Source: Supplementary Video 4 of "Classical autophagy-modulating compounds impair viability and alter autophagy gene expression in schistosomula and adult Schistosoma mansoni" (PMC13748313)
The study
The authors expose the blood fluke S. mansoni (BH strain), as cultured juvenile larvae (schistosomula) and as adult worms, to compounds classically used to induce or inhibit autophagy in other organisms. They assess viability, appearance, movement and expression of autophagy genes.

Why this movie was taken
It belongs to a set of eight recordings of schistosomula under different treatments (medium, DMSO, five test compounds and auranofin as positive control). Identified from the file number and supplementary list; no label is visible in the frames supplied. Larvae made by mechanical transformation of cercariae were cultured for 3 days, then kept with 0.31 µM bafilomycin A1, a compound commonly used to inhibit autophagy, for 120 h at the time of this recording. Transmitted-light view, inverted microscope, 10× magnification, single panel; no fluorescent marker, so colour reports nothing specific. The movie is a short live recording, not a 120 h time-lapse. Frame interval and scale are not given.

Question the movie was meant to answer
What do the larvae look like after this treatment, and do they move, and if so how?

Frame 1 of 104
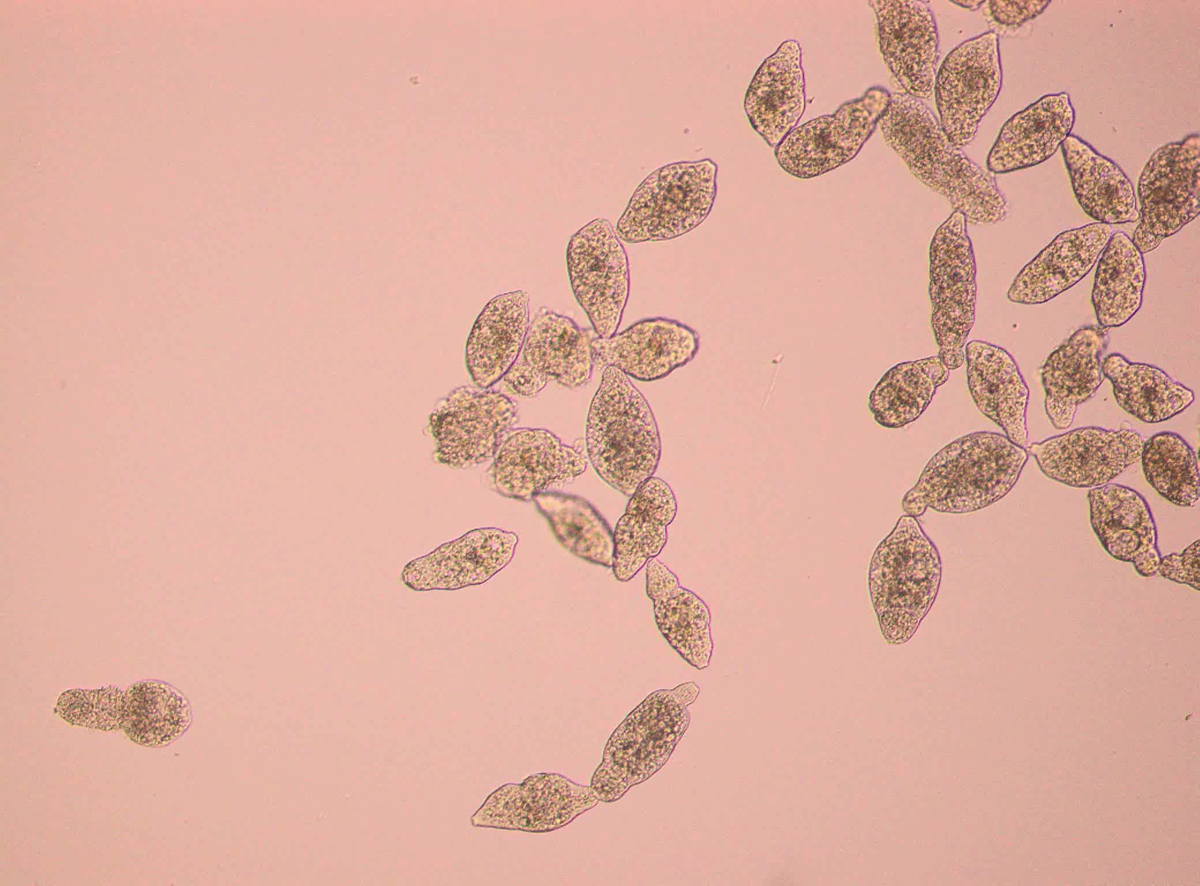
These are schistosomula, juvenile blood flukes about eight days after transformation, each a small muscular worm wrapped in a living syncytial tegument. Beneath the tegument, circular muscle narrows and lengthens the body while longitudinal muscle shortens it; coordinated by the nervous system, these layers let the larva probe, bend and crawl. Bafilomycin A1 blocks the V-ATPase, the proton pump that acidifies lysosomes, so in other organisms autophagic cargo accumulates undigested. It could also disturb other acidic compartments, possibly including the gut, so any damage need not come from autophagy alone. The recording asks whether neuromuscular function and body integrity survive 120 h of this.

The population looks mixed. Most larvae keep a continuous, smooth outline and a spindle or teardrop shape, often with one end drawn into a narrow tip or knob, and some have a waist that may be a muscular constriction. Their interiors are coarsely granular and rather opaque, which schistosome drug screens often score as stress, though no untreated larvae are shown here for comparison. A few in the central cluster are rounded with ragged, blebbed margins, suggesting tegument breakdown and probably dying worms. Many touch at their tips, whether by adhesion or chance. A single frame cannot separate active contraction from fixed posture.

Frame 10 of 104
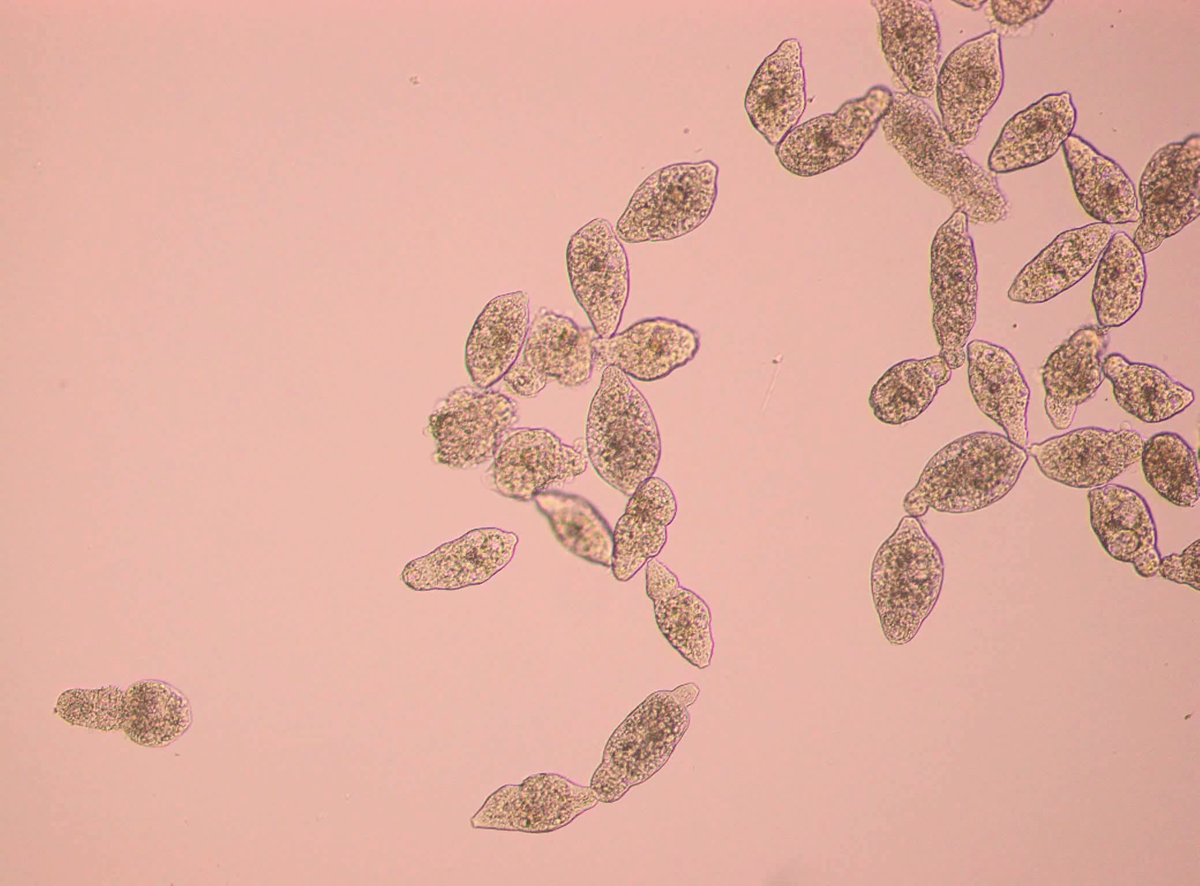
The larvae are almost still over this interval: none visibly extends, bends or crawls. The waists and narrow end-knobs seen at the start keep the same shape and place on the body, so no contraction wave is passing along these bodies now. They are held postures, either from sustained muscle tone or because the muscle is no longer actively reshaping the body.

Two larvae in the denser group shift most, each by only about 2% of its length: the one hanging at the end of its chain, and a short, knobbed larva beneath a slender one, which turns about its end-knob by roughly four degrees without changing length. Several larvae at the top of that group drift by 1 to 2%, while the isolated larva and the ragged central ones stay put. Bodies that move without changing shape fit passive drift or pivoting better than muscle work, so I would not score this as motility. The blebbed margins neither spread nor shed material.

Healthy schistosomula typically shorten and elongate repeatedly (PMC3894222), but with the frame interval unknown this stretch may be too brief to catch a slow cycle. Stillness here suggests low activity, and does not establish paralysis or death.

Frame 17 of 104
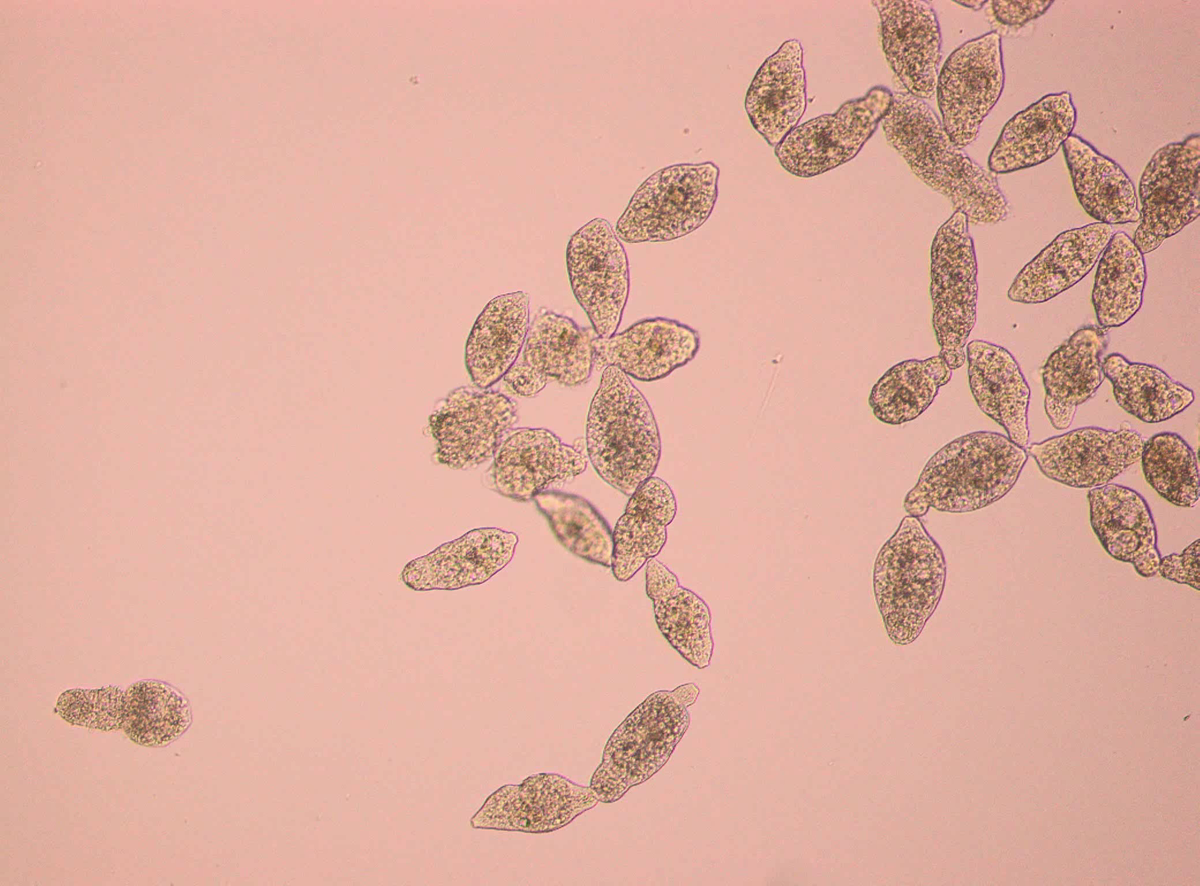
The larvae remain essentially motionless: no body lengthens, shortens or bends, and the waists and end-knobs persist without travelling. The larva hanging at the end of its chain shifts sideways very slightly but keeps its outline, so it is probably being swung passively about its contact with its neighbour, although a weak twitch is not excluded. The ragged larvae hold their blebbed margins, so no tegument breakdown is visibly progressing on this short timescale.

That smooth-outlined larvae are as still as ragged ones suggests that low activity does not require obvious surface damage. One possible route is neural: in other animals, the V-ATPase supplies the proton gradient that loads neurotransmitter into synaptic vesicles, so bafilomycin might weaken the drive to muscle. Energy depletion or general toxicity could also silence the muscle, and this recording cannot distinguish them.

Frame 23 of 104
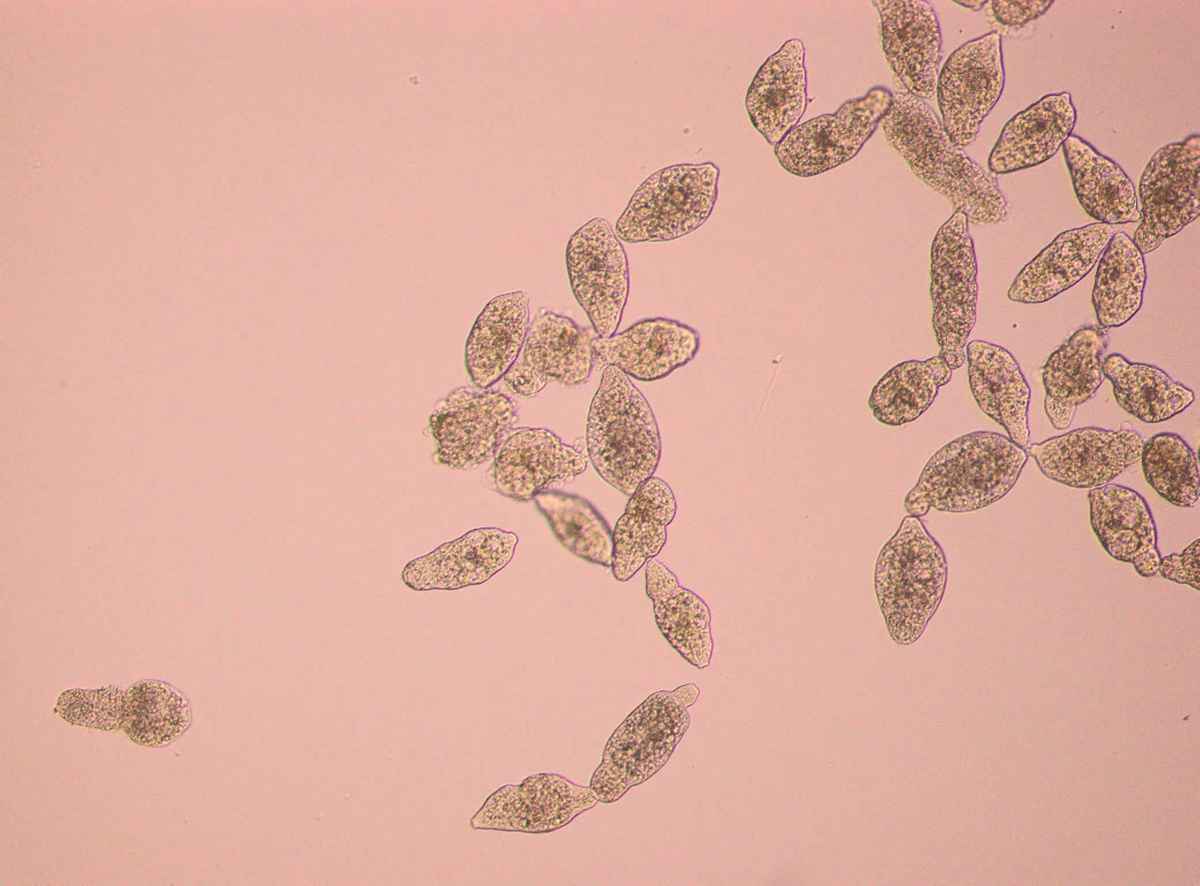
The larvae show no muscular activity over this interval: none lengthens or bends, and the end-knobs and waists stay where they were on each body. The larva at the end of its chain is still moving, however. It swings further in the same sideways direction, more slowly than before, and has now shifted by about 5% of its body length since the start. Its length and outline do not change, and the knob of the neighbour it touches has moved a little the same way. A rigid body easing in one direction favours passive drift over a twitch, although a weak pull through the neighbour's knob could look similar.

The coarse internal granules largely keep their arrangement, with no sign of gut contents or other tissue being pushed along inside a still body wall. Visible internal movement therefore seems as quiet as body-wall movement, although this magnification would miss fine signs of life such as beating flame cells in the excretory system. Smooth-outlined larvae could still be alive but inactive, and the ragged ones show no further loss of surface integrity.

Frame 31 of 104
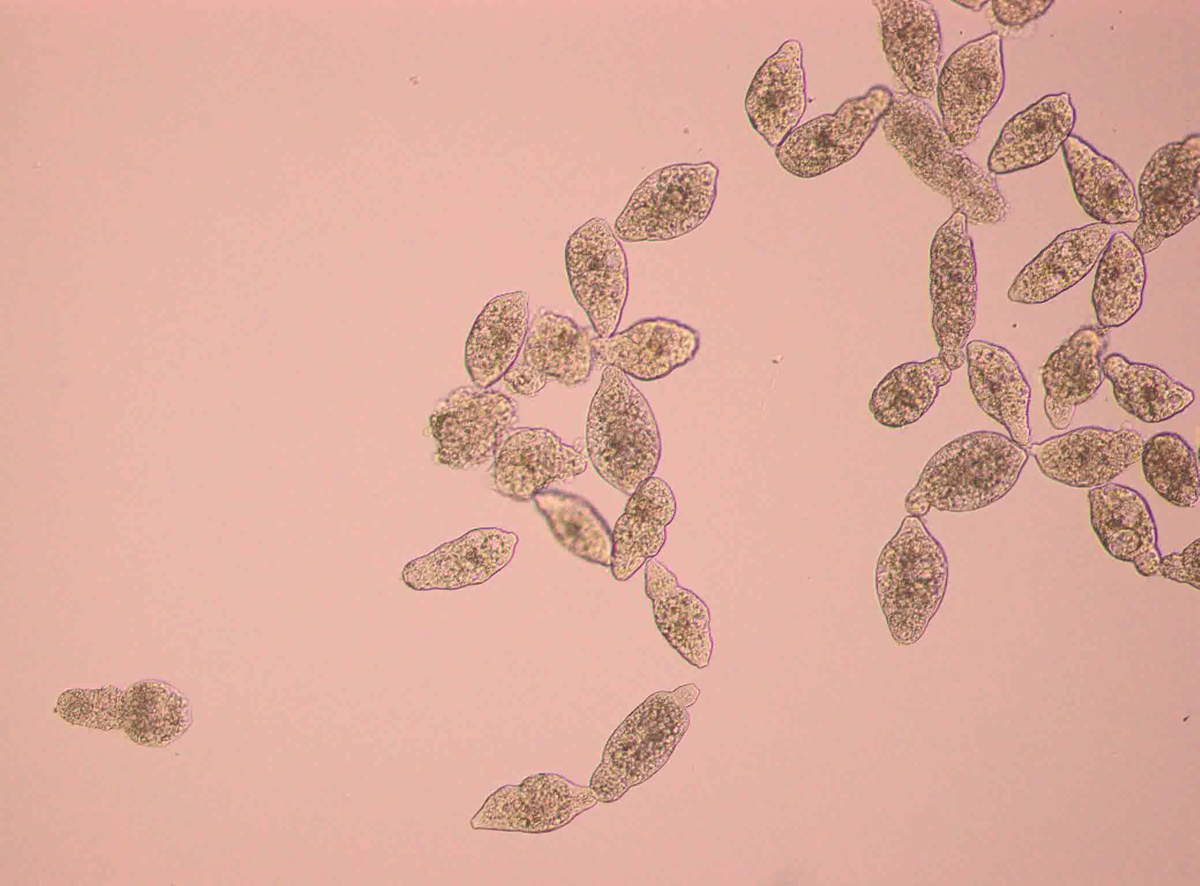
The larvae remain inactive, with no lengthening, bending or crawling. The larva at the end of its chain and one in the upper group seem to shift minutely at the tip, but neither completes a stretch or contraction, so this is too small to separate a faint twitch from drift.

Crowding cannot easily explain the stillness. The isolated larva has no neighbour to hold it, yet its narrow half and swollen half keep the same proportions, so its muscle layers are not visibly redistributing body volume. That fits a loss of rhythmic muscle drive within each animal, although a long pause between movements remains possible. The ragged larvae keep their blebs without visible shedding, so their surface damage probably built up earlier in the treatment and is not advancing fast enough to see here.

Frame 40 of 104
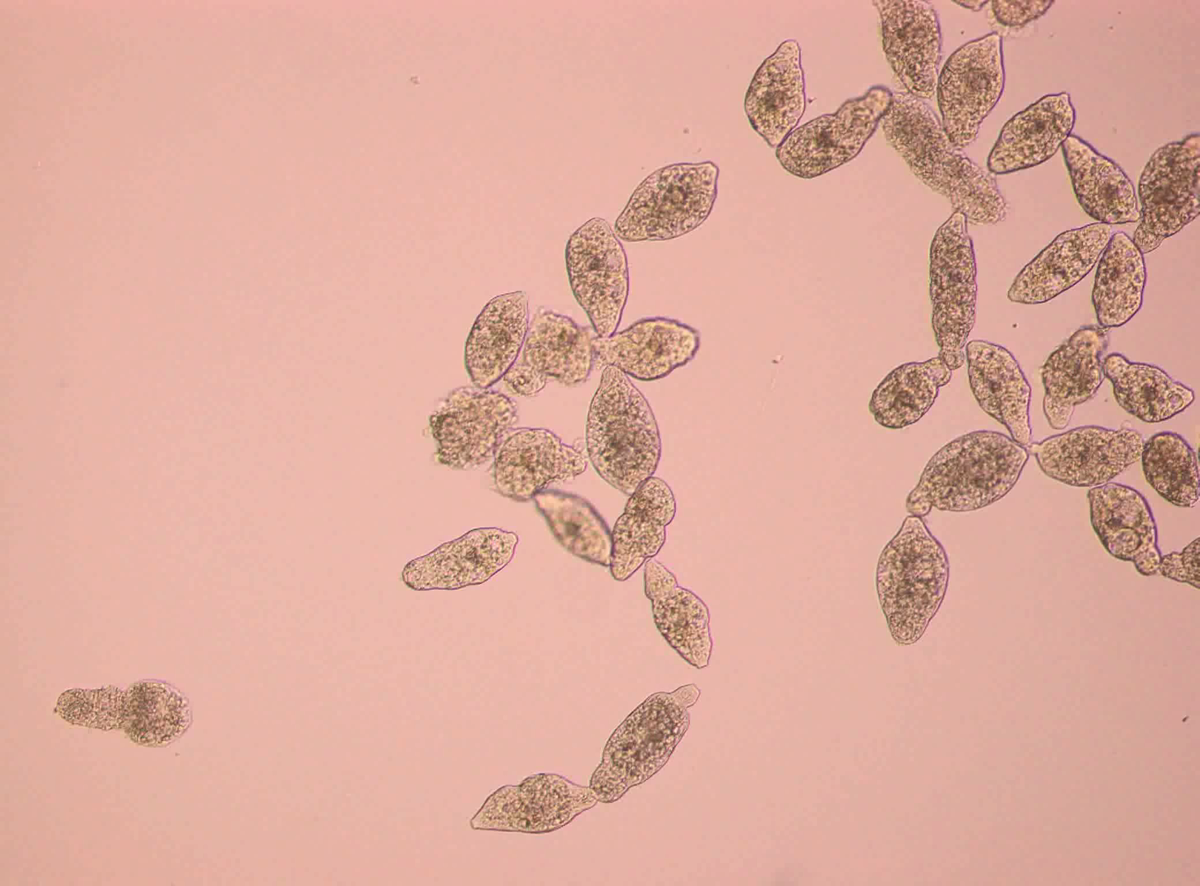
The larvae stay inactive. In the crowded group, where any change should be easiest to catch, no body visibly stretches, shortens or bends, and larvae that meet tip to tip keep essentially the same contacts. A contracting worm should tug on a neighbour attached to it. At most junctions nothing of the kind shows. At the end of the chain, the last larva and the knob it touches shift together by about 1% of a body length, continuing the earlier sideways drift as it dies away. That could be a passive pair moving as one or a very weak pull by the knob, so the junctions argue against strong pulling but do not exclude a faint one.

One larva in this group contains a rounded, pale-centred structure that holds its size and place. It could be a sucker seen face-on or a fluid-filled vacuole. Bafilomycin causes vacuoles in some cells, but this view cannot identify the structure, so I would not treat it as a drug effect. The ragged larvae show no further surface loss, so the picture remains one of very low activity with damage static on this timescale, and death is not established.

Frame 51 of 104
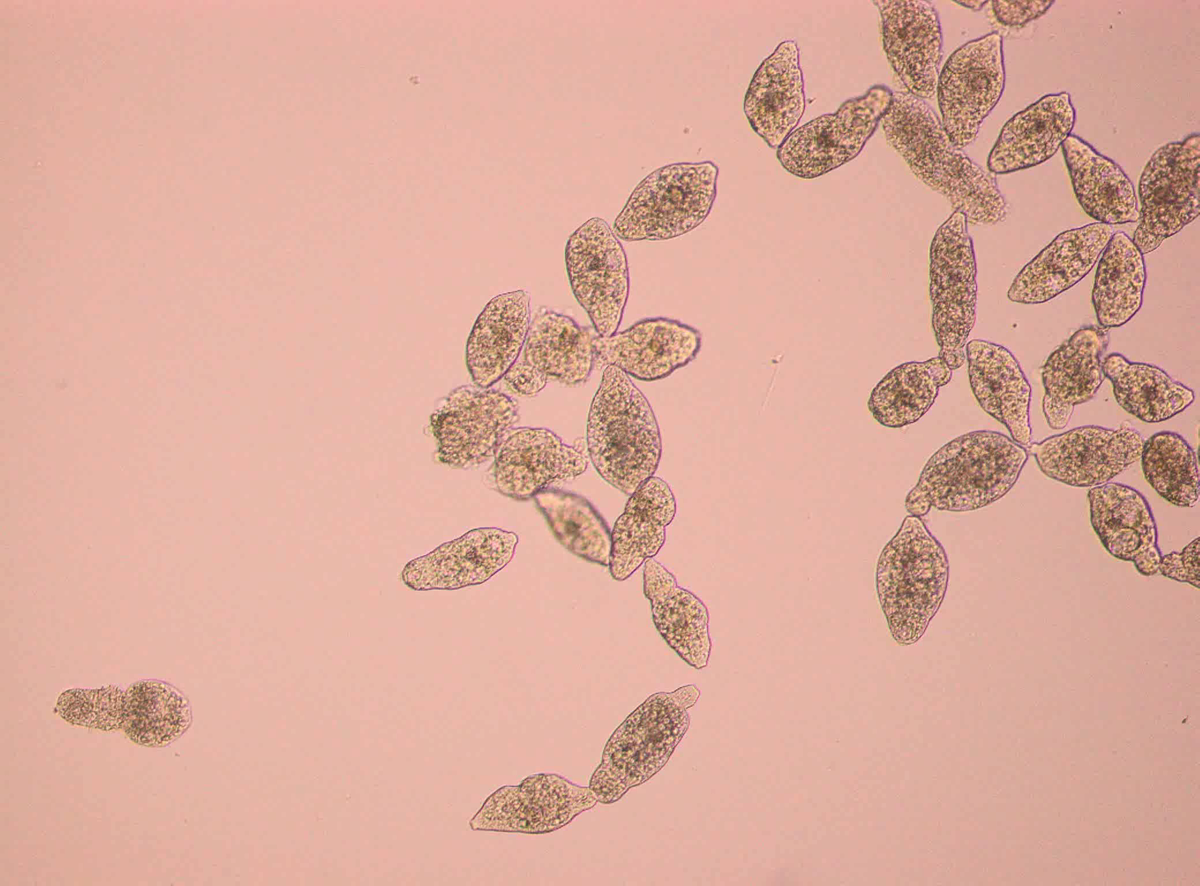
The larvae remain inactive halfway through the recording: none lengthens, bends or crawls, and the few tiny shifts in position never build into a stretch or contraction. The spindle-shaped larva lying out of focus beside the ragged ones keeps the same blur and outline, so it gives no sign of rolling or lifting, movements that a side-on outline alone might miss.

The smooth-outlined larvae also neither swell nor shrink, and the ragged ones keep their blebs without visible shedding. No rapid loss of volume control or tegument rupture is therefore under way. That fits a slow or already established injury, with muscle activity suppressed in bodies that are still mostly intact, but it does not prove that the tegument is still working, because a recently dead larva could hold its shape this long too.

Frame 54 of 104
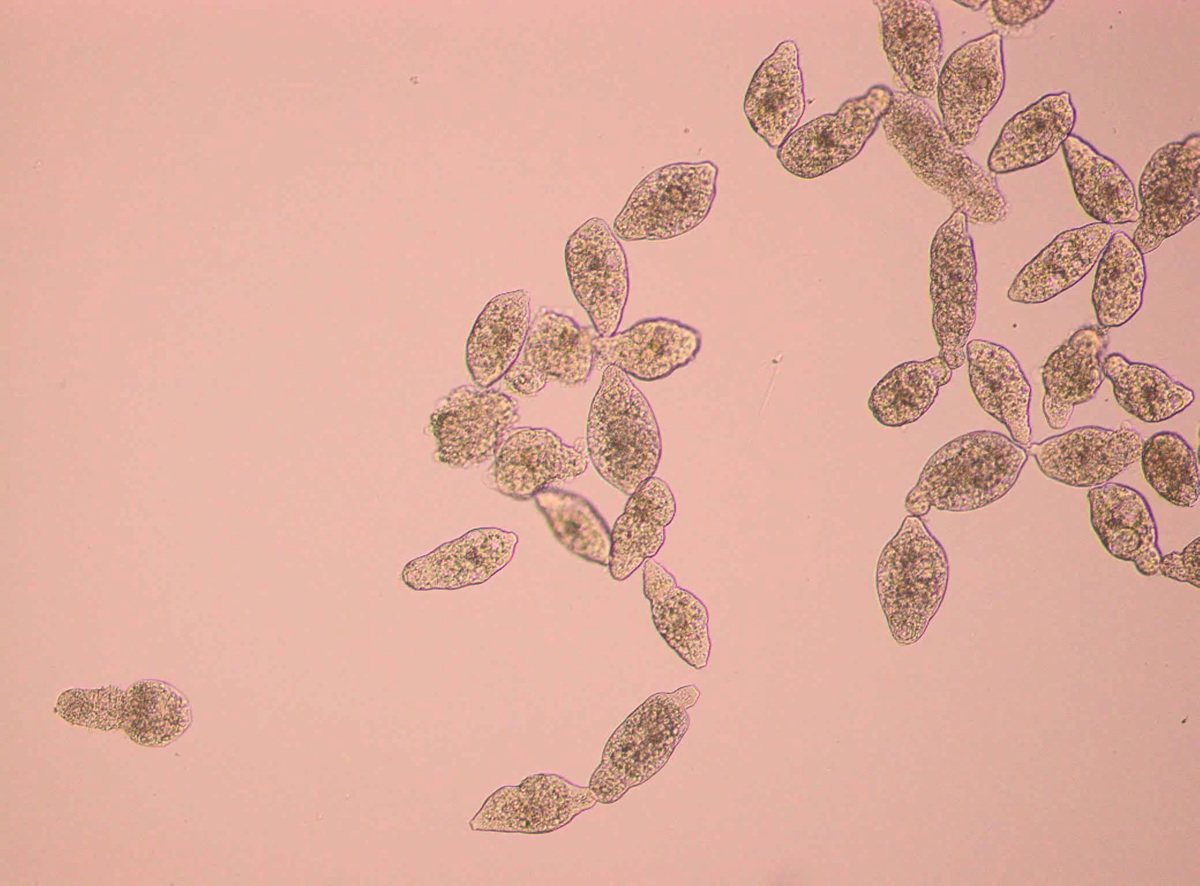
The larvae remain inactive over this short interval, with no body lengthening, shortening or bending, and no brief twitch that returns to its starting posture. In the crowded group, the knobbed ends and the fine tip-to-tip contacts stay fixed, so neither muscle layer is visibly changing body shape.

The larva with the rounded, pale-centred structure keeps it at the same size and place. It shows no pulsing or emptying, as a working sucker or a filling and draining cavity might, but so short a stretch cannot settle whether it is a resting sucker or a stable vacuole. The ragged larvae neither spread their blebs nor shed material. This adds to the case for suppressed neuromuscular activity with static surface damage, but it does not reveal whether the cause is lysosomal failure, reduced nerve signalling or general toxicity, or which larvae are still alive.

